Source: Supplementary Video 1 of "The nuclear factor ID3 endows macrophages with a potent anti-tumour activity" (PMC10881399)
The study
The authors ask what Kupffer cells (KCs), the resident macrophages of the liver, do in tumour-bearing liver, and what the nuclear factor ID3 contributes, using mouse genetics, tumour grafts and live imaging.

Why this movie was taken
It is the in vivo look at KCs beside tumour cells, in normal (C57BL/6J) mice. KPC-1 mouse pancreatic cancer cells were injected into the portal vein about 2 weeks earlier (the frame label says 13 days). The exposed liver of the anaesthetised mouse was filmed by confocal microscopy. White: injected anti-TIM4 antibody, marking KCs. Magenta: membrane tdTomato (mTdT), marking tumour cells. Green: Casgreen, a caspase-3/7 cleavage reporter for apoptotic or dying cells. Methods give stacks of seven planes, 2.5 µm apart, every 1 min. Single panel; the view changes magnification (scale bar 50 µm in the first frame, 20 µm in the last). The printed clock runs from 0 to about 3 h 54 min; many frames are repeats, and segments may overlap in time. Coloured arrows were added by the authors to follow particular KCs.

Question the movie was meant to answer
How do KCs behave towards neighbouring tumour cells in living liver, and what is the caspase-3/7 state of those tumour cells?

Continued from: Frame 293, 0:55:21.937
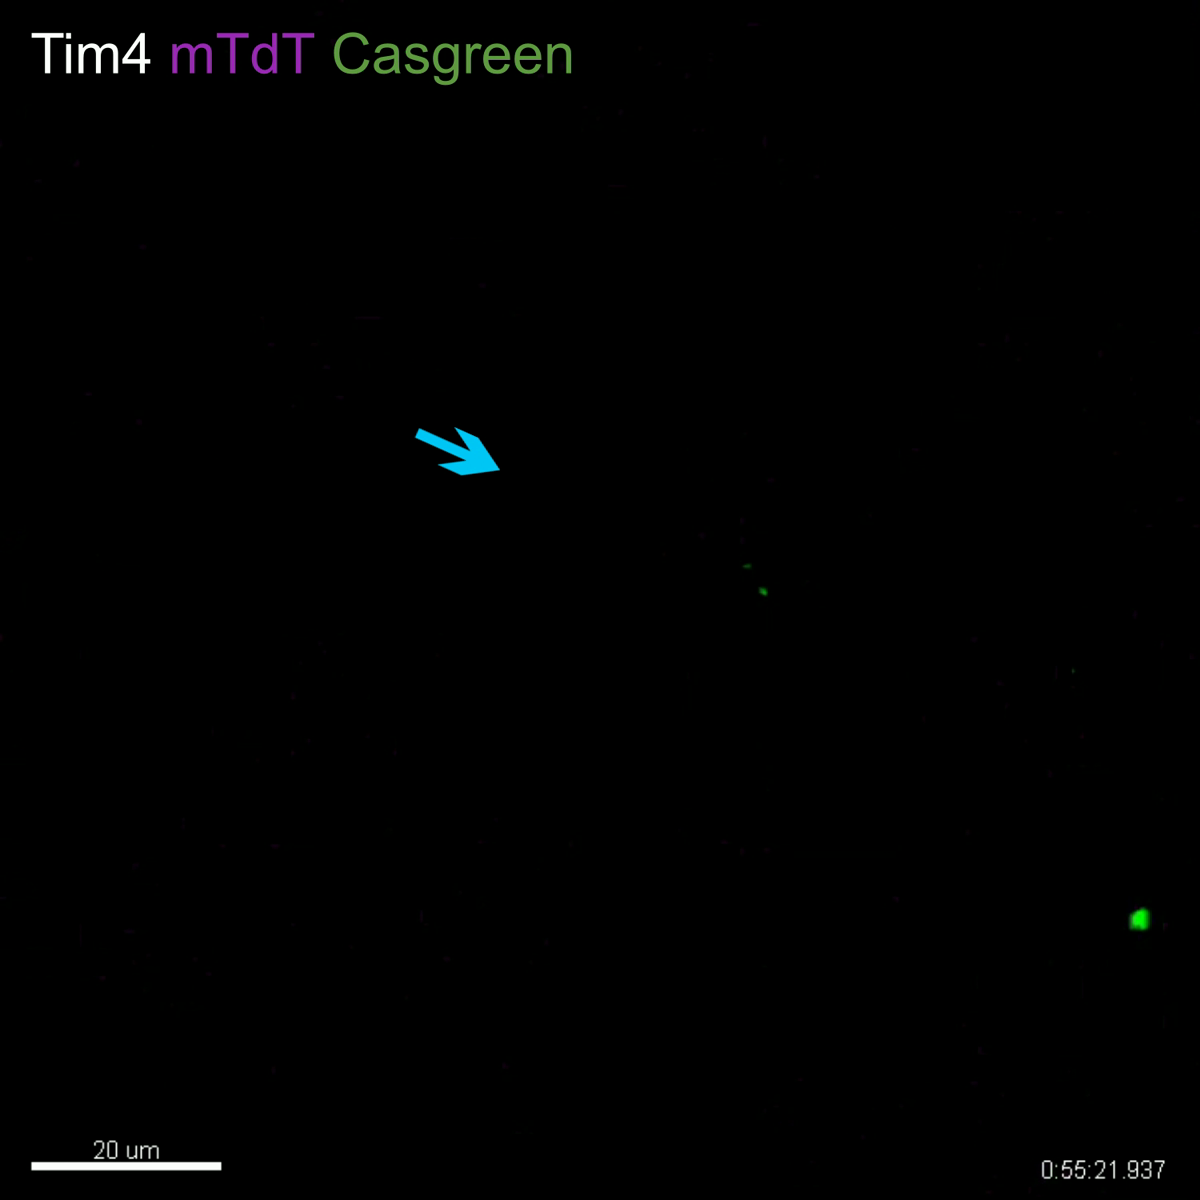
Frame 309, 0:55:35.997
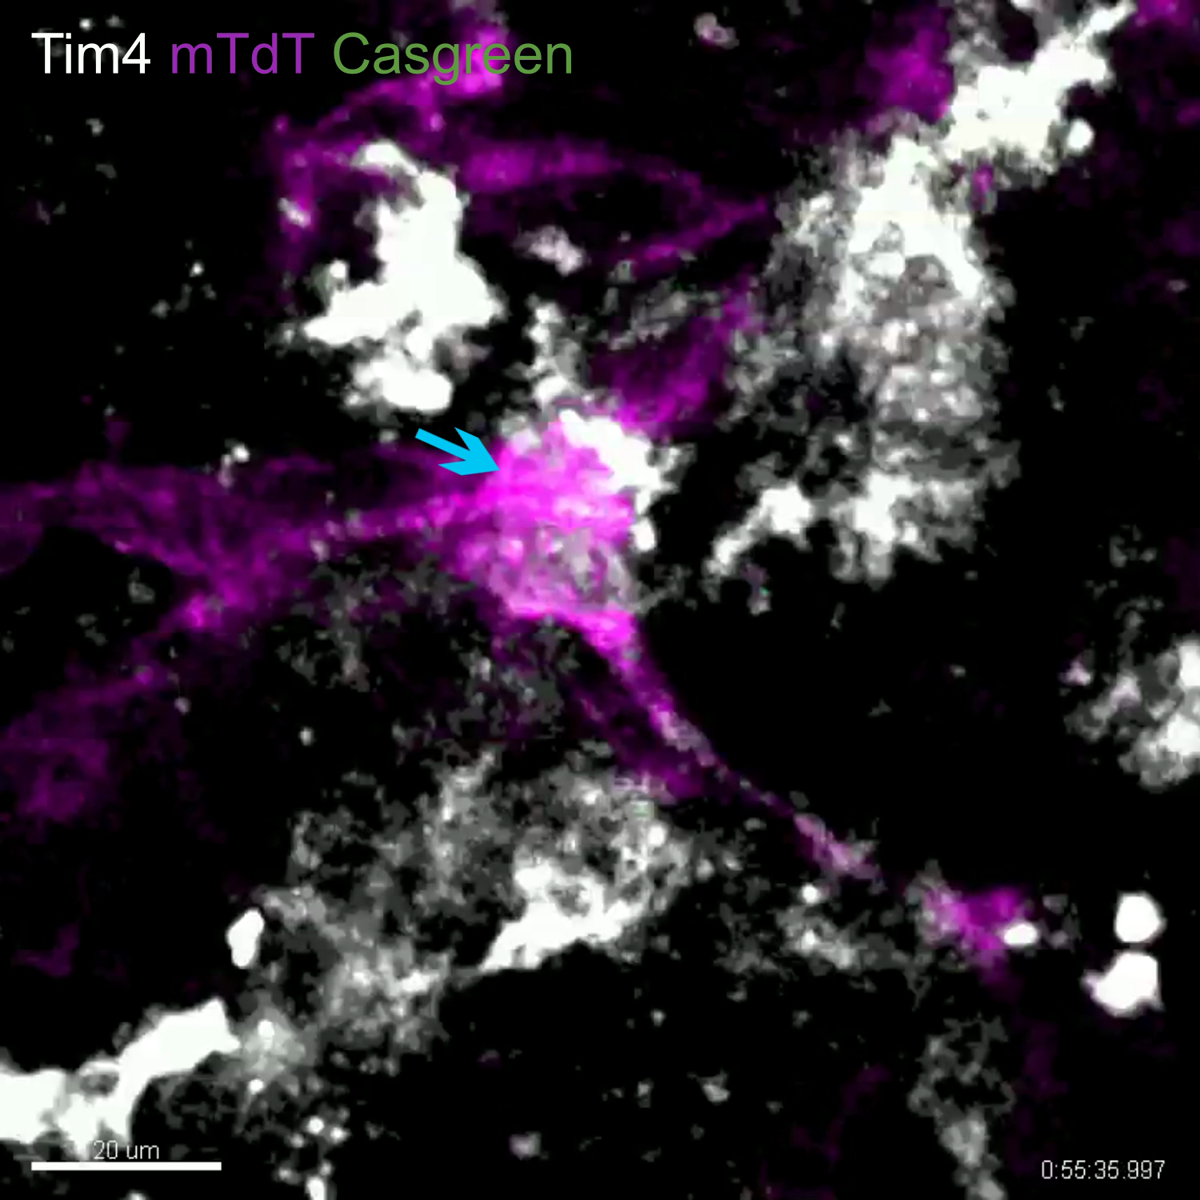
The Kupffer cell keeps its hold on the rounded tumour body, and nothing visibly moves in these 14 seconds, which are shorter than the stated one-minute sampling. With TIM4 back in view, its coverage reaches beyond the dense crescent on the shoulder. Patchy, weaker TIM4 overlies the lower half of the tdTomato-bright body, probably as thin macrophage lamellae, although depth projection could mix the two cells. The tumour body still joins its branches, so this looks like partial wrapping of a living, caspase-negative cell rather than completed uptake.

The merged view also places the Casgreen-positive debris. The small puncta coincide with a TIM4-positive speck just off a neighbouring Kupffer cell's projection, so they may be macrophage-associated debris. The Casgreen-bright body matches one of two compact, round TIM4-positive bodies, with no extended Kupffer cell visible around it; this weakens the case for uptake and leaves loose antibody-coated or autofluorescent debris equally plausible.

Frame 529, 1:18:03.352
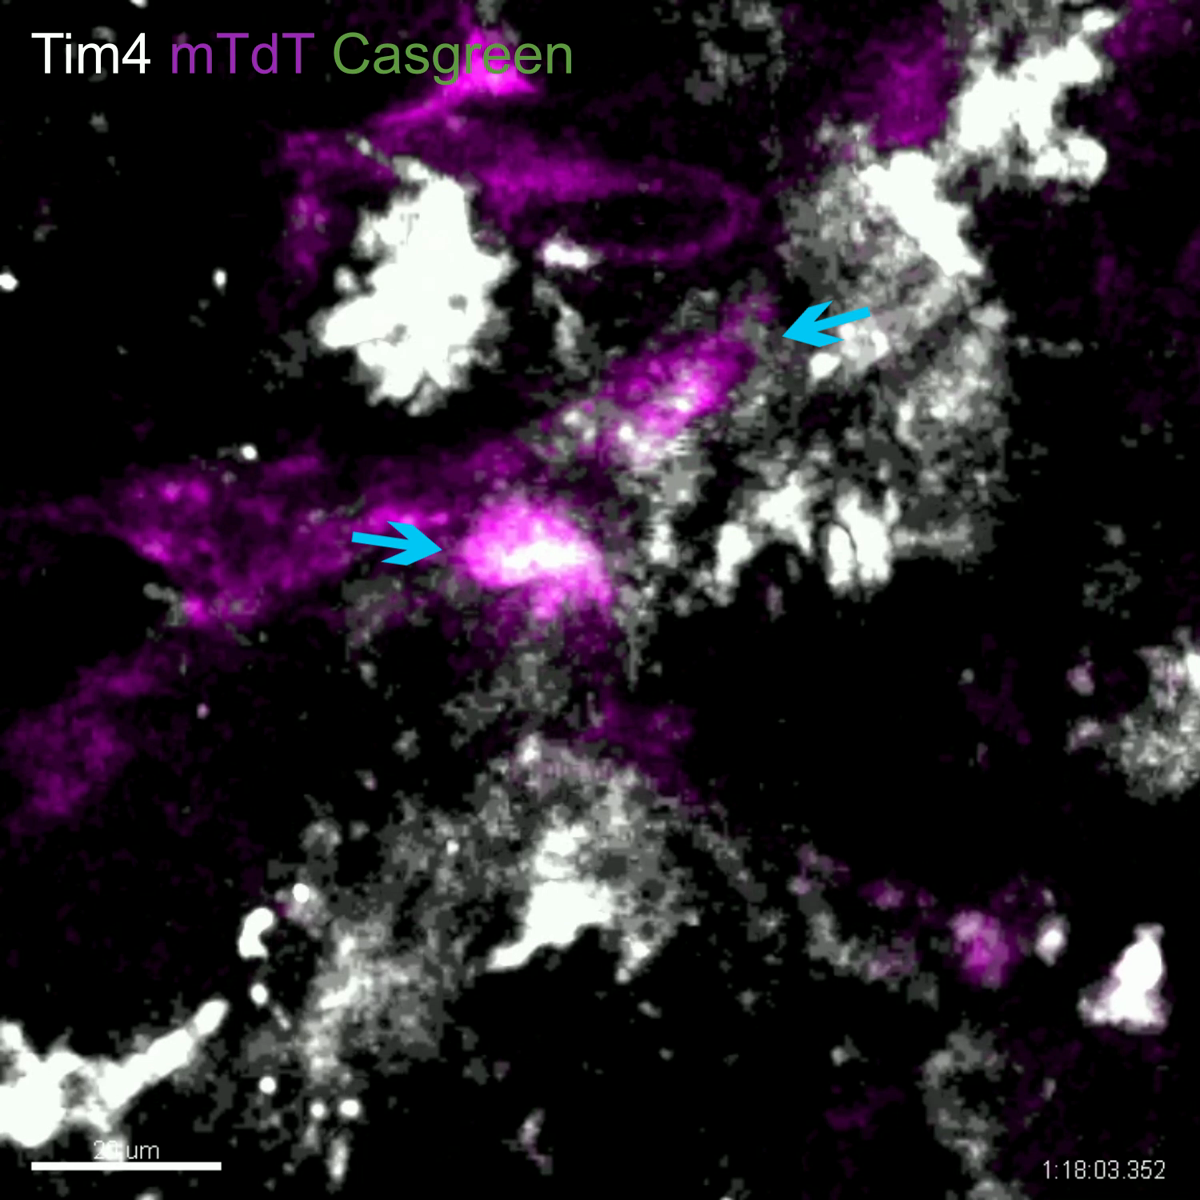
The tumour structure gathers into two bright bodies, and the Kupffer cell's dense membrane comes to lie between them. Within about nine minutes, tdTomato in the upper branch condenses into a second compact body, and the dense TIM4 crescent separates it from the original one. By the end that crescent has dispersed. The lower body has shrunk from roughly 20 to 15 µm, with a TIM4-rich core, and TIM4 speckles the other, consistent with wrapping or partial uptake. Whether tdTomato still bridges the two beneath TIM4 cannot be seen here, so this could be pulling apart, a rounded cell dividing, or simply a covered junction.

The long process thins into beads and mostly fades, leaving small remnants near its tip. Other tumour branches keep their brightness, so this is a local change, probably retraction or fragmentation. tdTomato is displayed more dimly than in the first hour, however, so a fine connecting thread could persist unseen. Macrophage traction and membrane nibbling are plausible causes; movement in depth is another.

No separate Casgreen signal appears, but the near-white core could mask it, so caspase activity there is unresolved.

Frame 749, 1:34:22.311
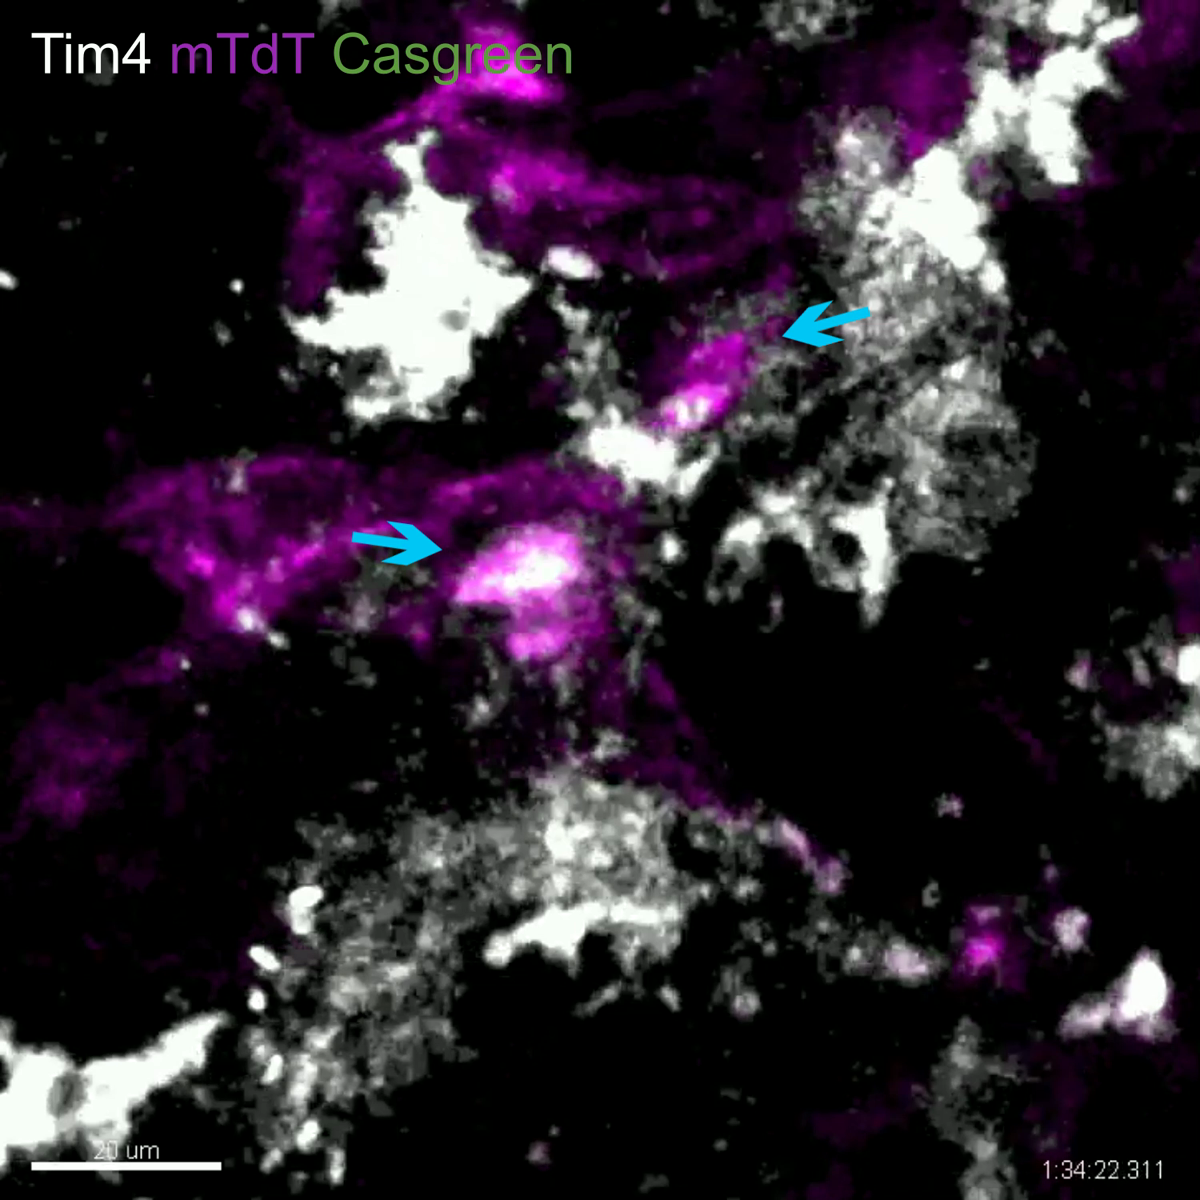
The Kupffer cell keeps hold of both tumour bodies, and the upper one now looks like a piece being enclosed. Its tdTomato tail shortens abruptly at about 1:26–1:29, leaving a compact body roughly 10–14 µm long with weak TIM4 around much of its edge and dense TIM4 packed at its base, facing the other body. That fits a phagocytic cup built by actin-driven membrane, although closure cannot be seen, and a contracting tumour cell pressed against the macrophage could look similar. The dense TIM4 returned by about 1:23, so its earlier dispersal was temporary.

The lower body keeps its TIM4-rich core and becomes two-lobed, but shrinks little more; it may be partly ingested tumour material or overlapping cells. A faint tdTomato strand again runs from it toward the old process tip, so the process was not lost completely and probably survived as a thin thread or at another depth.

No separate Casgreen signal appears, though the TIM4-saturated areas could hide it. Neighbouring Kupffer cells reshape their projections but stay in place, as expected of sinusoid-anchored residents.

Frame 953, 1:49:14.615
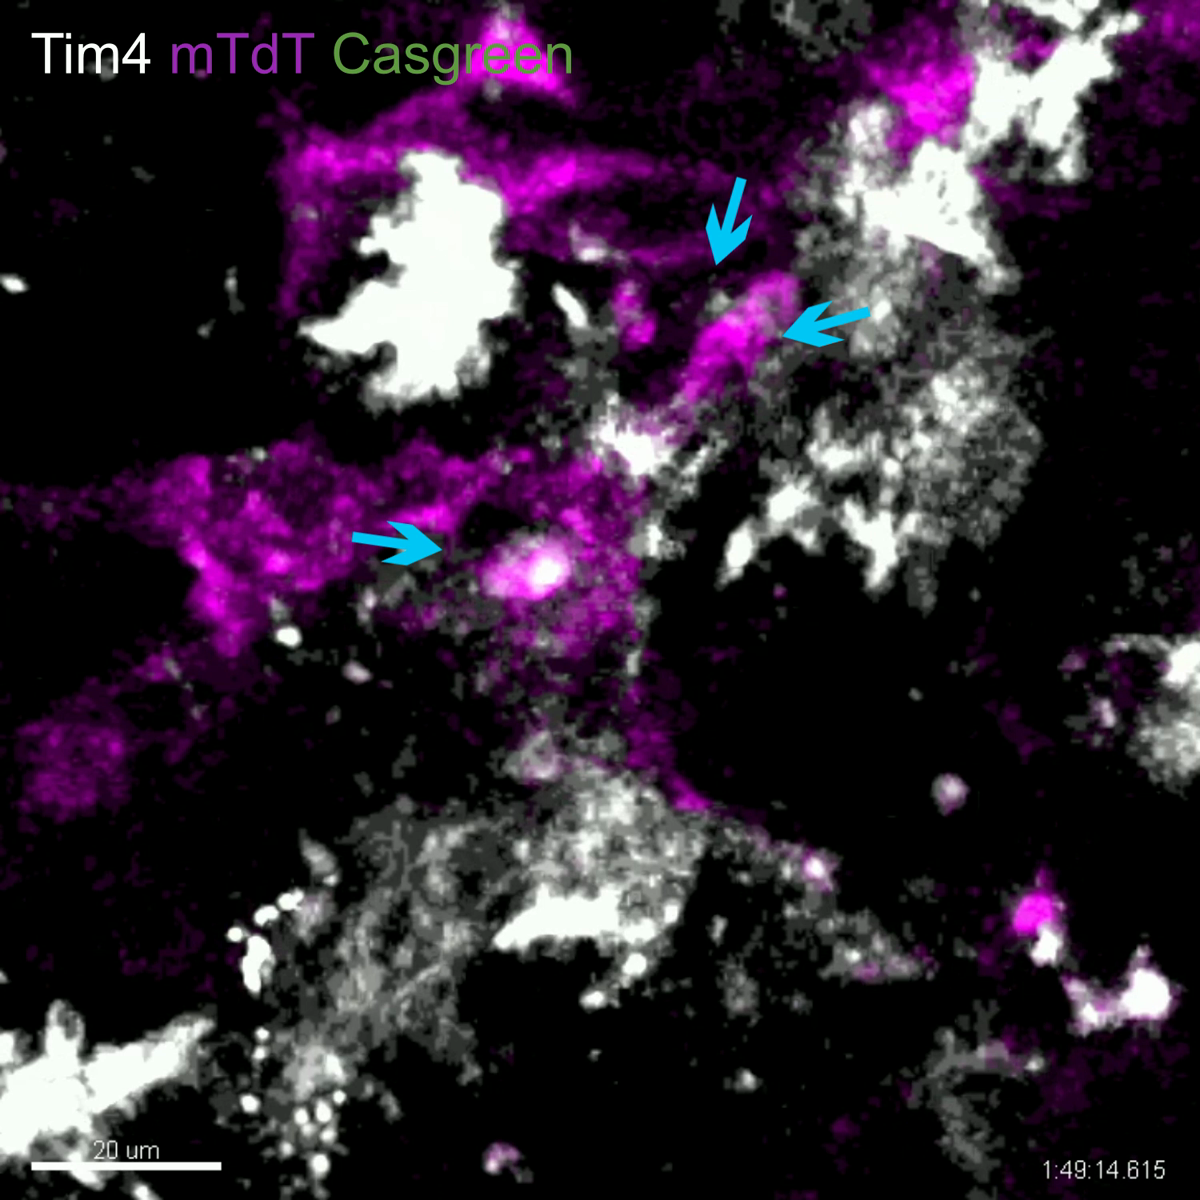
The Kupffer cell appears to be processing the two tumour bodies differently. The lower one condenses steadily, from a two-lobed mass about 15 µm across to a smooth oval of roughly 7 × 10 µm, with TIM4 concentrated at one end and diffuse tdTomato around it. This fits tumour membrane compacted inside a phagocytic compartment, where the macrophage would acidify and digest it, although a tumour cell retracting beneath the macrophage remains possible. A round dark space beside it, clear from about 1:37 and bordered by tdTomato, could be a vacuole or the tumour cell's nucleus.

The upper body instead rounds to about 7–8 µm by 1:44, then lengthens from about 1:46 into a strip nearly 20 µm long. That weakens my reading of a piece being enclosed: it is still deformable, probably pulled by the macrophage or extending itself. In the last minute tdTomato alone is displayed about 30% brighter, so some of the strip's length and of the sheet around the oval is membrane that had been too dim to see. A small tdTomato body appears beside the strip at about 1:46, with some TIM4, perhaps a torn-off fragment or material entering focus. No separate Casgreen signal appears, with the same masking caveat.

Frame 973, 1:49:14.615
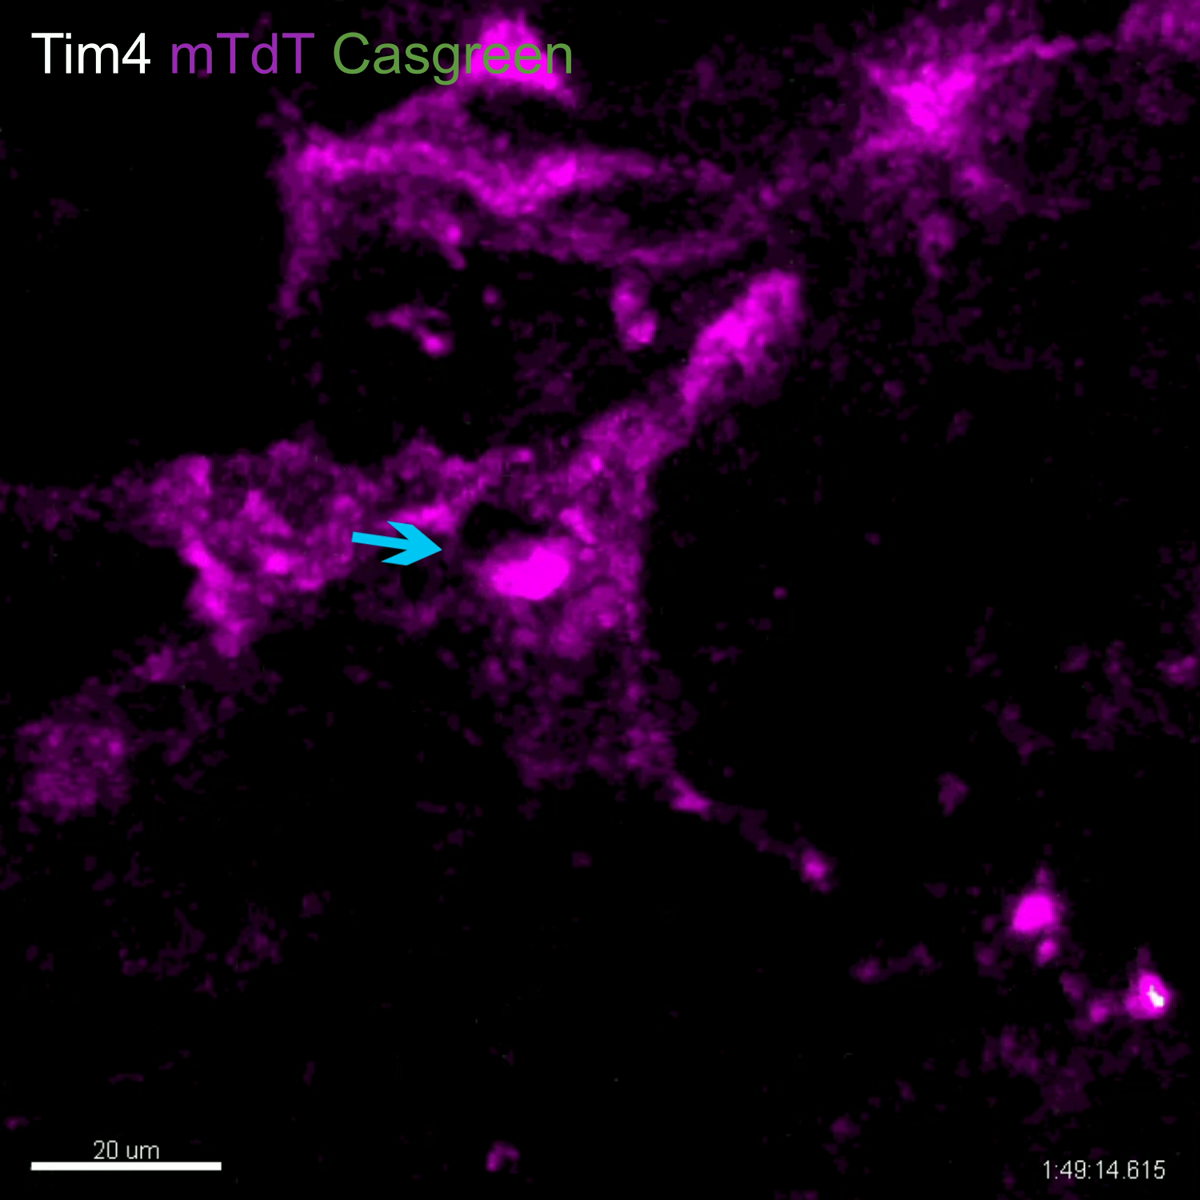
The clock has not moved, so hiding TIM4 tests how separate the two tumour bodies are. They are still joined: tdTomato runs under the dense TIM4 patch, linking the upper strip to the broad lower sheet. The Kupffer cell was therefore covering a bridge rather than parting two pieces, although overlap in depth could imitate one. A thin tdTomato process also still leaves the sheet toward the old tip and breaks into beads only farther out.

The lower oval stays compact and bright within that diffuse sheet, beside the round dark space. It may be tumour membrane packed into a phagosome, but a tumour cell's own internal membranes next to its nucleus would look similar. With TIM4 removed, its core shows no Casgreen, whereas the distant debris still has a bright core, so the near-white signal was TIM4 and executioner caspase activity remains undetected.

A tdTomato fragment about 6–8 µm long lies where the compact, TIM4-bright Kupffer cell had hidden it. Similar bodies lay within this cell's outline at 0:00 and 0:55, so it has probably carried ingested tumour membrane throughout, though autofluorescent lysosomes or material above or below it are not excluded.

